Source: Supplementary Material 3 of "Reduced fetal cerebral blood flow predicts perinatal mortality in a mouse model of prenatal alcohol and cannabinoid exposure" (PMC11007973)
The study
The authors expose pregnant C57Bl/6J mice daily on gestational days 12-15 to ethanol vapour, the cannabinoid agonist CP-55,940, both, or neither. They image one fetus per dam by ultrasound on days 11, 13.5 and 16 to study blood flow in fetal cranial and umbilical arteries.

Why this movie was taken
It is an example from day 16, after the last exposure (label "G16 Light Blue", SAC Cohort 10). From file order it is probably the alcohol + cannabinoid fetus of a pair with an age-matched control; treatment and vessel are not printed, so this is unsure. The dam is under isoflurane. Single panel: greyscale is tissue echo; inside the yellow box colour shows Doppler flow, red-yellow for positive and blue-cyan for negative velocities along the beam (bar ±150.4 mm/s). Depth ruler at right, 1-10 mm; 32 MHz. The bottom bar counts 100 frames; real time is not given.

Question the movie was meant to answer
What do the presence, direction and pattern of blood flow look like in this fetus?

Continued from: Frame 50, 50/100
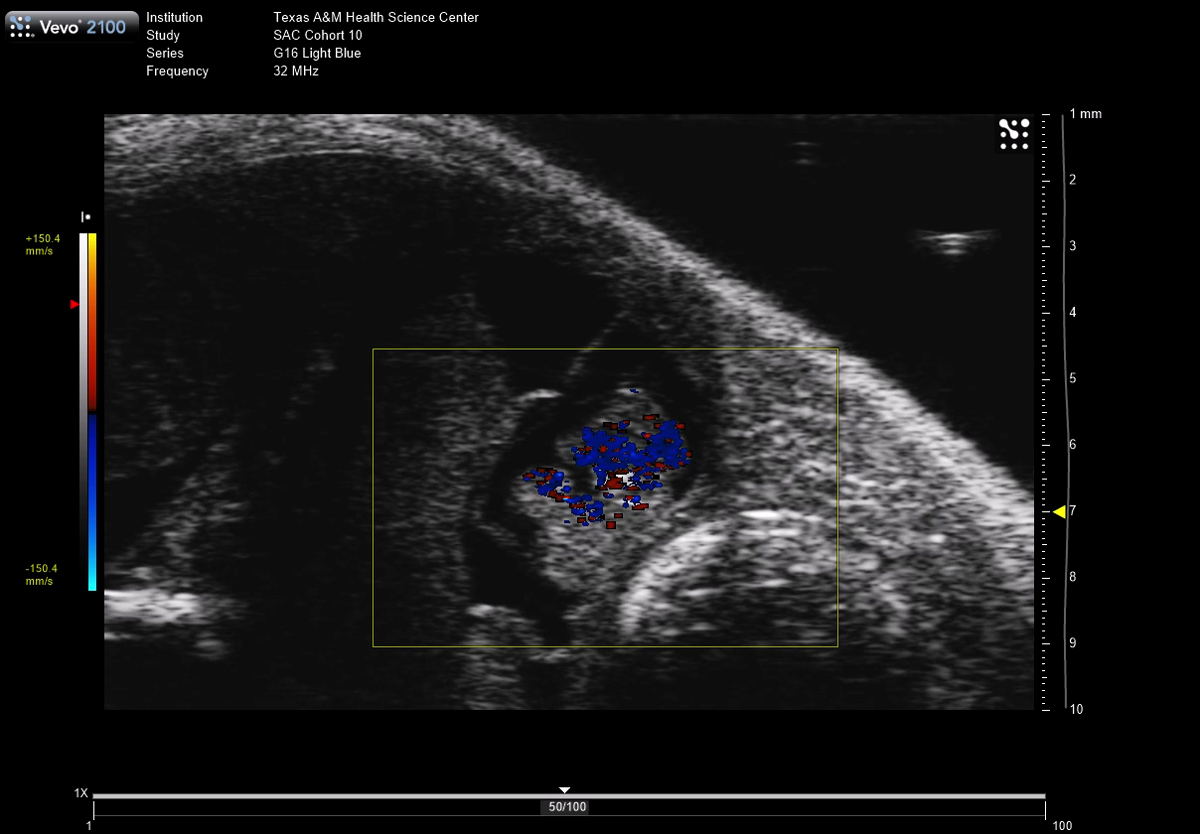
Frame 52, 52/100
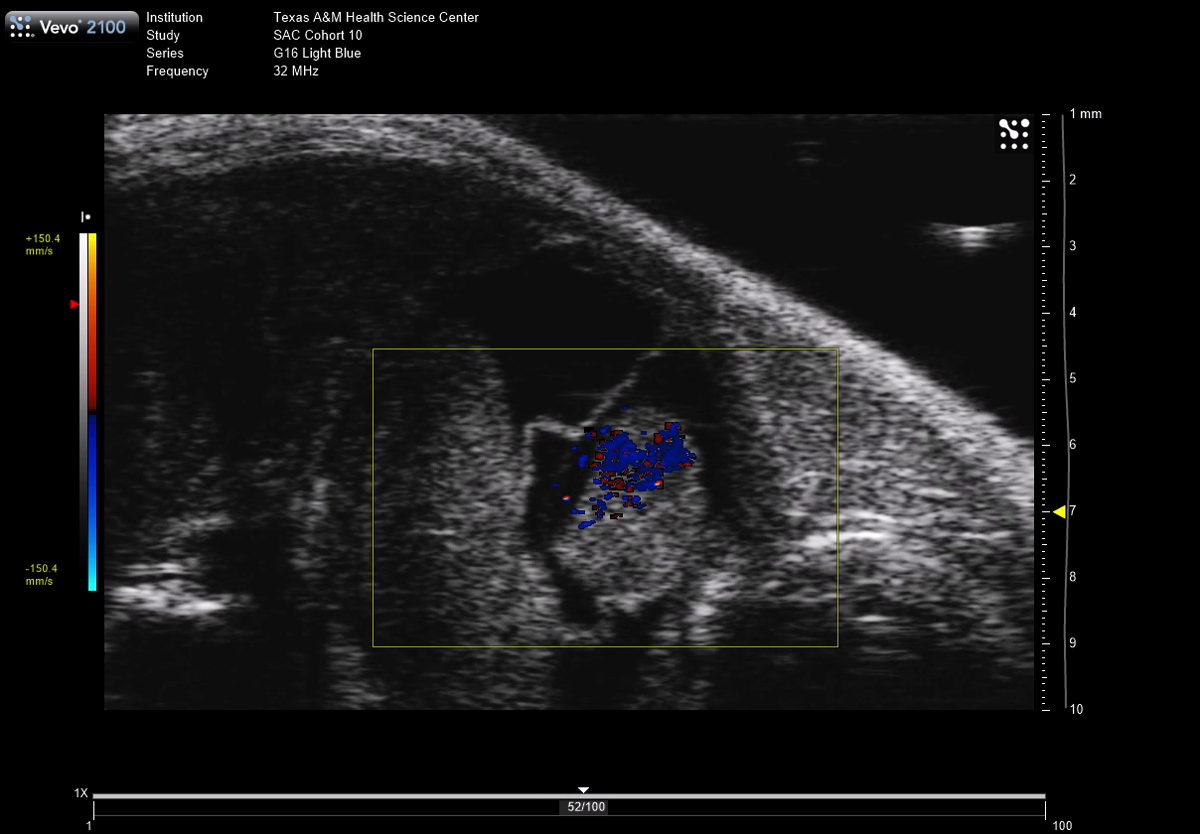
The dam most likely takes a second breath, because her tissues repeat the earlier excursion after the pause. Her flank bulges outward by roughly a quarter of a millimetre in each of the two steps, about half a millimetre in all; the membrane and lobe are already shifted after the first, and in the second the dome largely leaves the plane while the membrane stands out as a sheet between two fluid spaces. This recurrence about 32 frames after the first strongly favours breathing over a probe slip.

The edge cluster nearly vanishes as fluid replaces its tissue, so its source leaves the plane. Slow, mostly negative signal persists in the lobe's core, while the few specks now over fluid, some with higher positive velocities, are probably motion or carry-over.

The breath also offers a rough timescale. In the pulsed-wave recording with this fetus's label, brief low-velocity bursts recur every 1.8-1.9 s, most likely the same slow breaths, which would put this movie near 17 frames per second. A comparison fetus beats every 0.4 s, so the still period would have spanned about three beats. The core's lack of any pulse across them argues against arterial flow.

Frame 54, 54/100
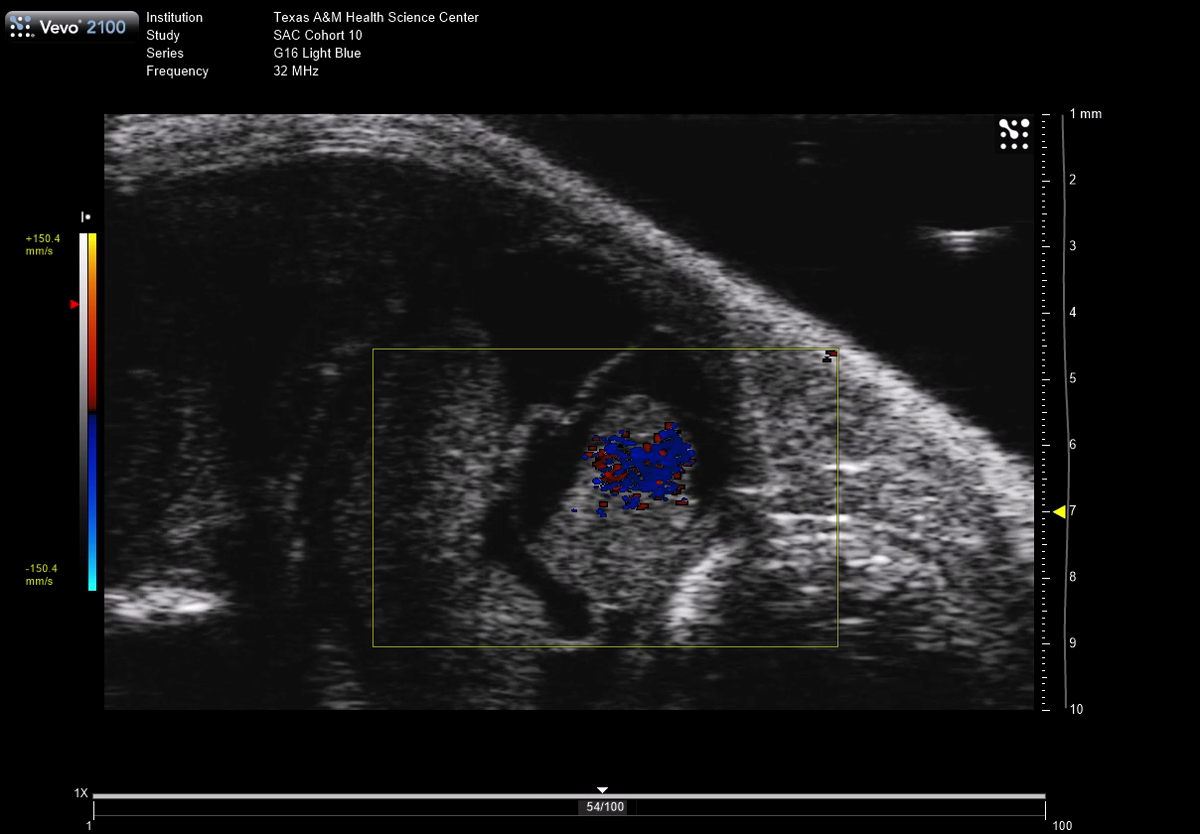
The dam's second breath turns around here. Her tissues swing slightly further in the first step, when the dome's bright edge all but disappears. They rebound in the second: her flank sinks back, one limb of the dome returns as a strong curved line, and the lobe is again joined to broader tissue below. This closely repeats the order and speed of the first excursion, as expected from a regular breathing cycle, although the return is not yet complete.

The Doppler signal in the lobe's core still registers as slow and mostly negative, with a compact fill. As the lobe's tip rises by about 0.3 mm, however, the signal stays at its old depth. A perfused vessel should move with its tissue, so carry-over or a source fixed to the beam explains this better than flow. Most stray specks over the fluid disappear within one step, consistent with motion or carry-over. The new positive specks at the dam's skin are probably wall motion, and they show that tissue movement alone can produce colour here. The edge cluster has not returned.

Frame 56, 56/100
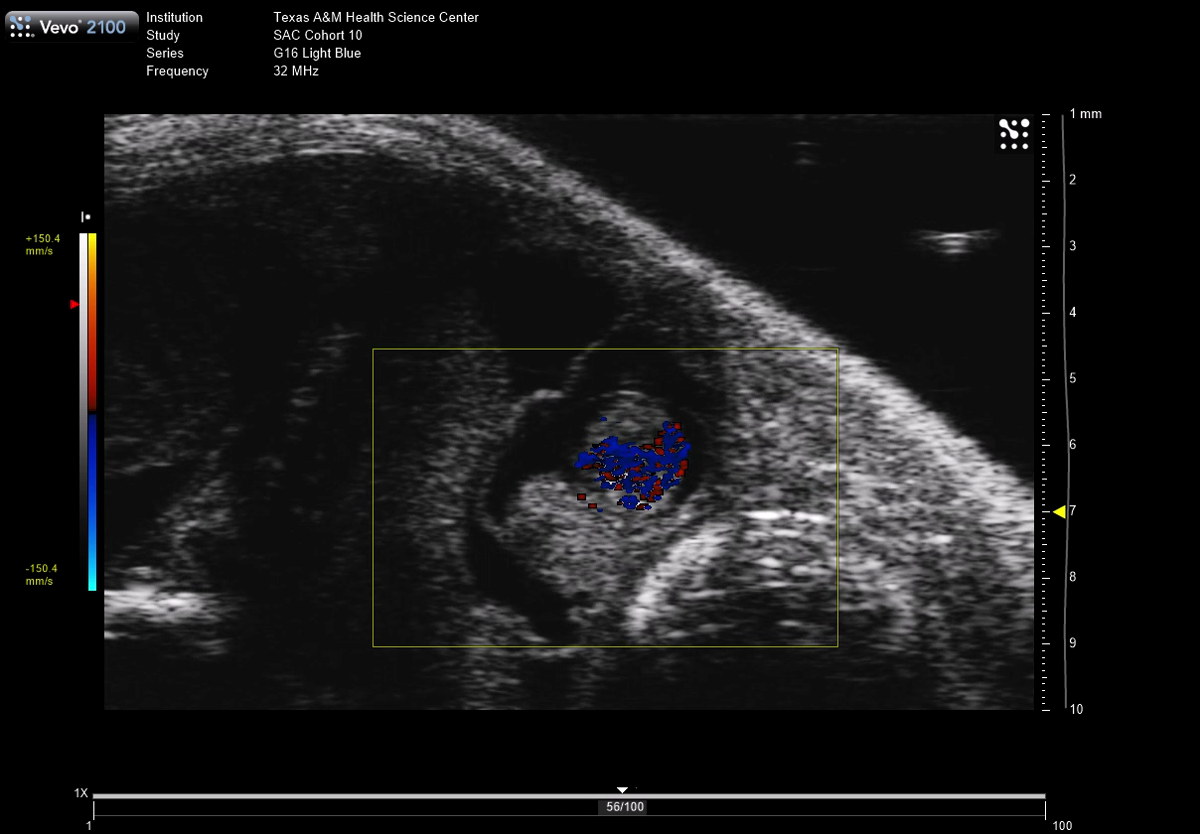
The dam is relaxing after her second breath, and the conceptus settles back with her, quickly and then more slowly. The dome's near limb slides by roughly 0.4 mm in the first step and about 0.15 mm in the second, while its crown and far limb return to view. The lobe regains its narrow waist and the fluid notch beside it. This is almost the same picture as at clock 24, again about 32 frames apart, so the breathing rhythm looks regular.

The Doppler signal in the core stays slow and mostly negative but becomes more broken, with more positive specks along its lower and outer margins. Similar specks appeared at this stage of the first breath, so they probably reflect plane position or tissue motion. The signal again barely follows the anatomy and reaches into the notch, where fluid lies, which fits carry-over and is hard to reconcile with a fixed vessel. The edge cluster has not yet returned.

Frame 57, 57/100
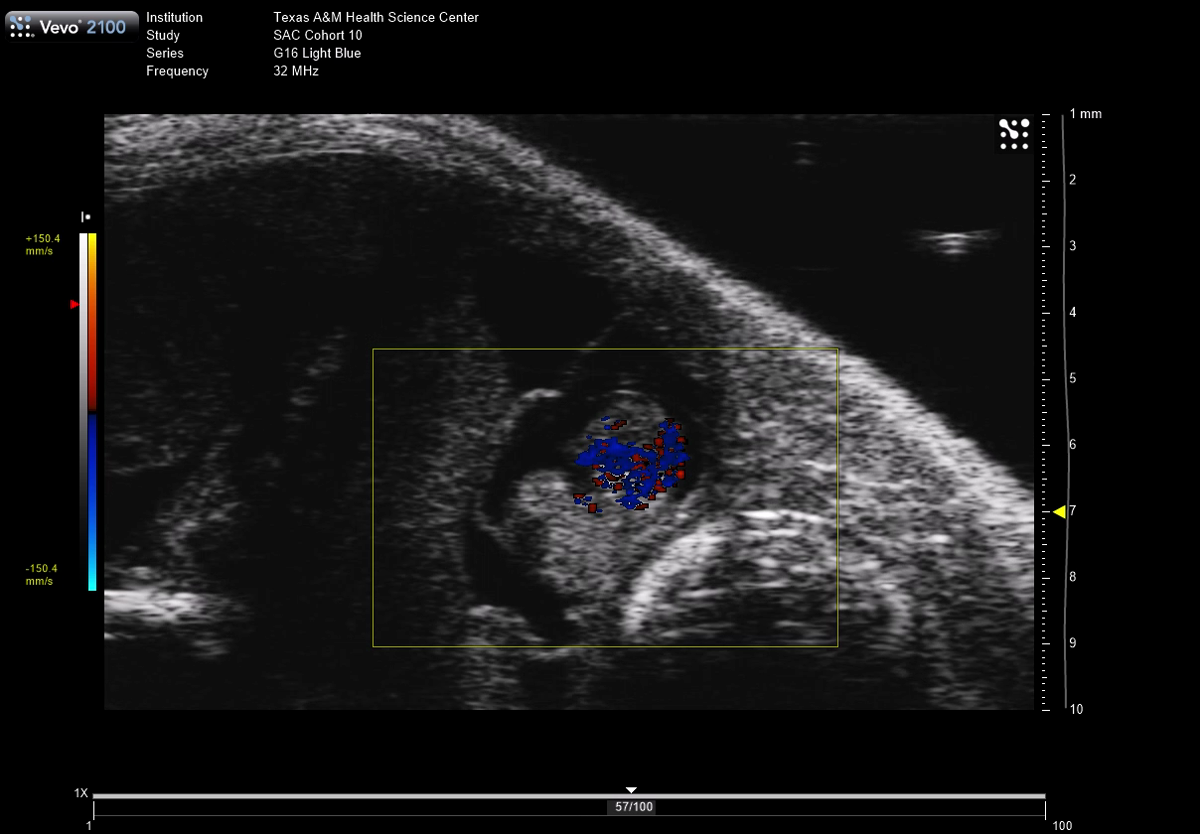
The dam's relaxation after her second breath is slowing: the dome slides only about 0.1 mm in this step, after larger shifts in the two before. Its crown now joins the far limb in a more continuous curve, while the membrane's upper strand fades and its lower part stays sharp, probably because the thin sheet tilts out of plane. The same stage and the same strand loss came 32 frames ago at clock 25, so the dam's breaths are returning the conceptus along much the same path each time.

The Doppler signal in the lobe's core stays slow and mostly negative. Positive specks remain scattered through it, and a few mixed specks appear toward the lobe's tip and beside the waist, but these changes are within the usual flicker. The specks near the waist cannot yet be called the edge cluster's return, and no surge or reversal appears.

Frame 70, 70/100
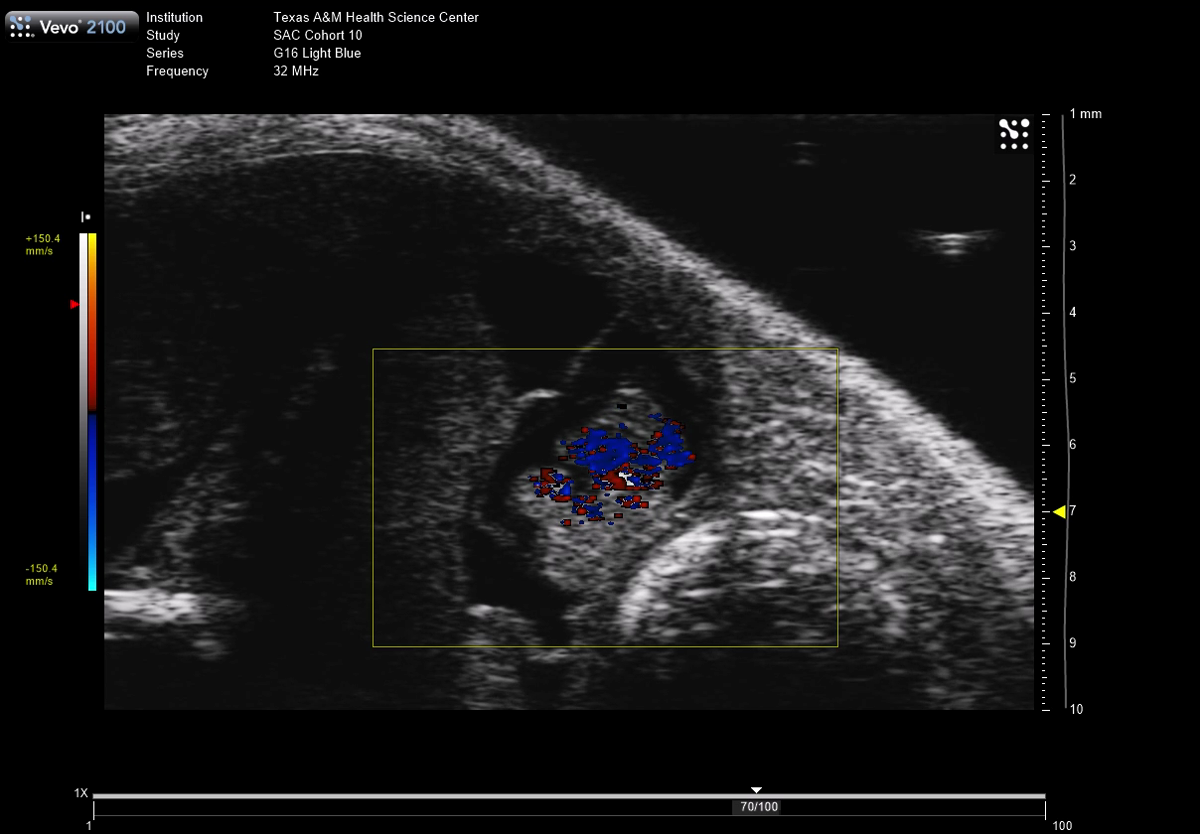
The dam completes her second breath and her tissues come to rest where they did after the first, with the dome nearly still and the membrane's upper strand back in plane. As the lobe settles, the edge cluster refills from a few specks near its waist to a fuller group of mixed signs. Its source has now left and re-entered the plane twice, so breathing best explains its disappearance.

Slow negative signal persists in the core, while positive patches gather beside and below the returning bright reflector, as they did at this stage of the previous breath, and cover more area than before. This repeat links them to breathing position rather than to a heartbeat. Vibration or false signal at the reflector and an opposing vessel drifting through the plane both remain possible, but the signs lie in scattered blocks and no tube-like channel forms. No heartbeat rhythm stands out.

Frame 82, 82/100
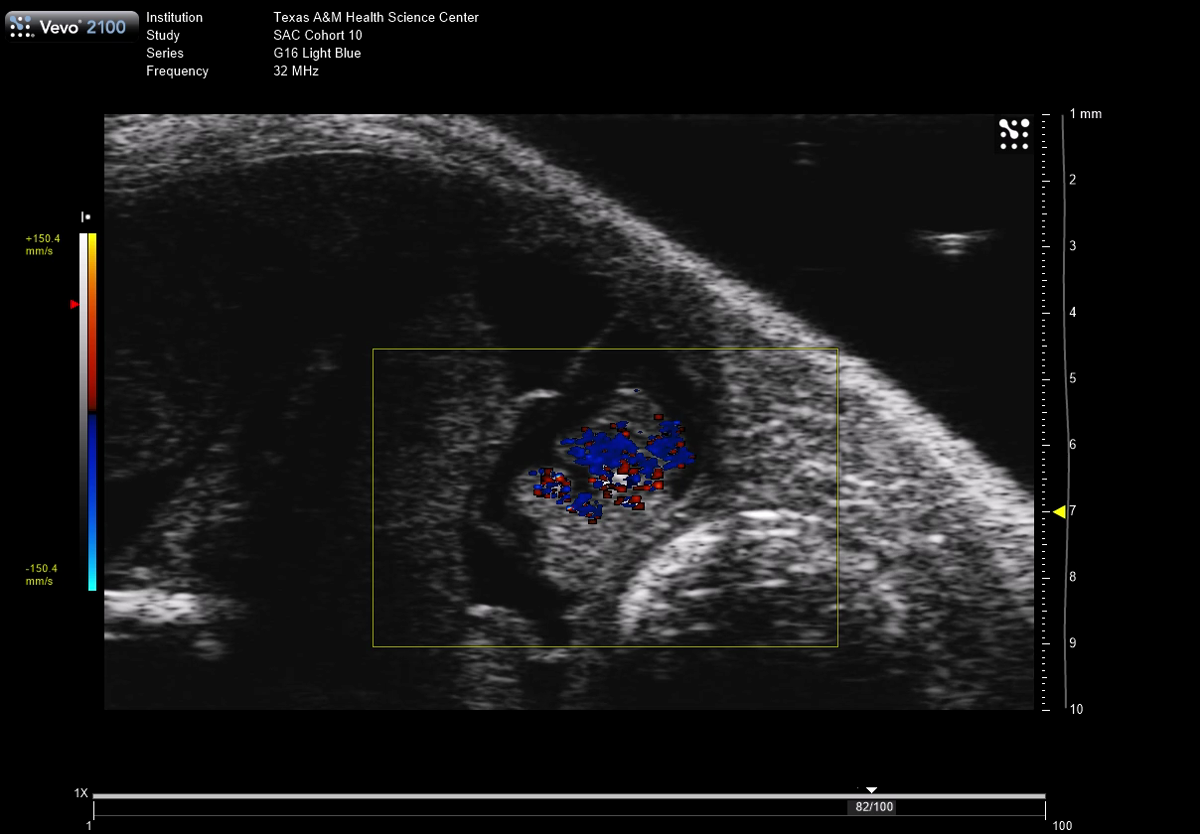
The conceptus and uterus rest between maternal breaths, as they did from clock 38 to 50, with the dome and membrane holding almost still. The lobe's core keeps its slow, mostly negative Doppler signal, without a surge, gap or reversal. A second still period without a pulse, probably spanning about two beats at the heart rate of a comparison fetus, makes arterial flow here still less likely. Very slow venous flow or non-flow signal could give this steadiness.

Positive patches around the bright reflector thin early, but return beside and below it by the end. At the matching stage of the previous breath they had stayed sparser, so breathing position alone does not set their strength. Intermittent vibration or fluctuating false signal could explain them, as could variable flow in a small opposing vessel, but no regular beat emerges.

The deeper patch becomes more compact and negative, while the edge cluster stays mixed. If the breathing rhythm holds, the next excursion is due around clock 84.

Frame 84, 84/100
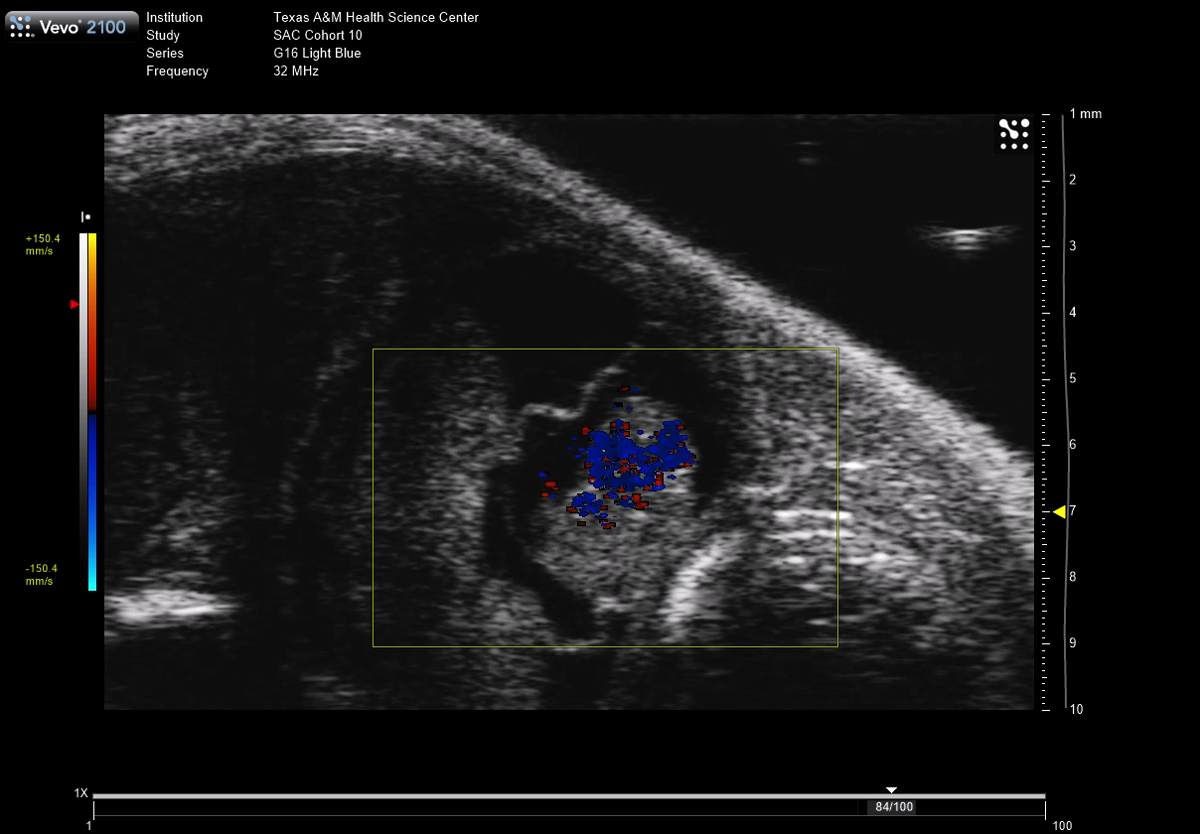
The dam takes a third breath on the predicted schedule: her tissues are nearly still in the first step, then her flank bulges outward by about 0.3 mm and carries the uterus through the imaging plane in the second. Excursions that begin near clocks 19, 51 and 83 are each about 32 frames apart, so this is very probably regular breathing under anaesthesia. The dome keeps its near limb this time, with stacked bright echoes where its crown was, so this frame catches a slightly earlier phase of the excursion than clock 52 did.

The edge cluster collapses to a few specks as fluid replaces its tissue, its third such loss at this stage, again pointing to its source leaving the plane. Slow, mostly negative signal persists in the core and the deeper patch, with carry-over a likely contributor because some of it now lies over fluid. The bright reflector disappears and the positive patches thin, yet some remain, so vibration there cannot be their only source unless they too are carried over. Nothing pulse-like appears.

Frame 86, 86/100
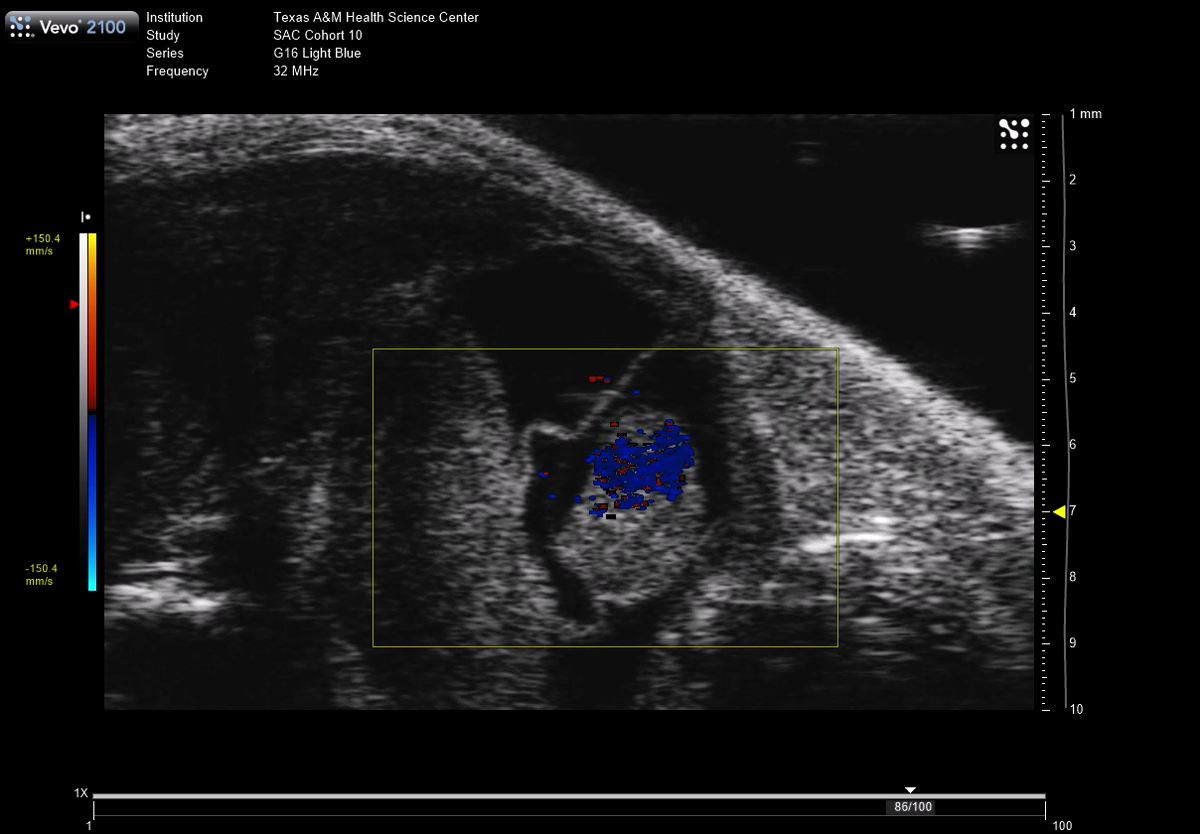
The dam's third breath reaches its furthest displacement in the first step and just begins to relax in the second. The first step is large: the dome's bright limb fades almost away. In the second the membrane and lobe are nearly still, but her flank has already sunk back by about 0.15 mm. At the matching clock 54 the rebound was further advanced, so this breath was sampled at an earlier phase, and the 32-frame interval is approximate.

The lobe now appears as a nearly complete oval of solid tissue, about 2.4 by 3 mm, with fluid along both flanks and partly beneath it. That bulk favours a fetal part or placental tissue over a cord loop. The dome's site lies beyond the fluid, so the dome probably belongs to something else, such as a neighbouring fetus or the dam.

The Doppler signal in its core stays slow and negative, briefly broken and then more compact, with fewer positive specks, and some of it lies over fluid beside the oval. The same fuller fill accompanied both earlier breaths, so plane position or carry-over explains it. The deeper patch shrinks to a few specks, probably because its tissue leaves the plane.

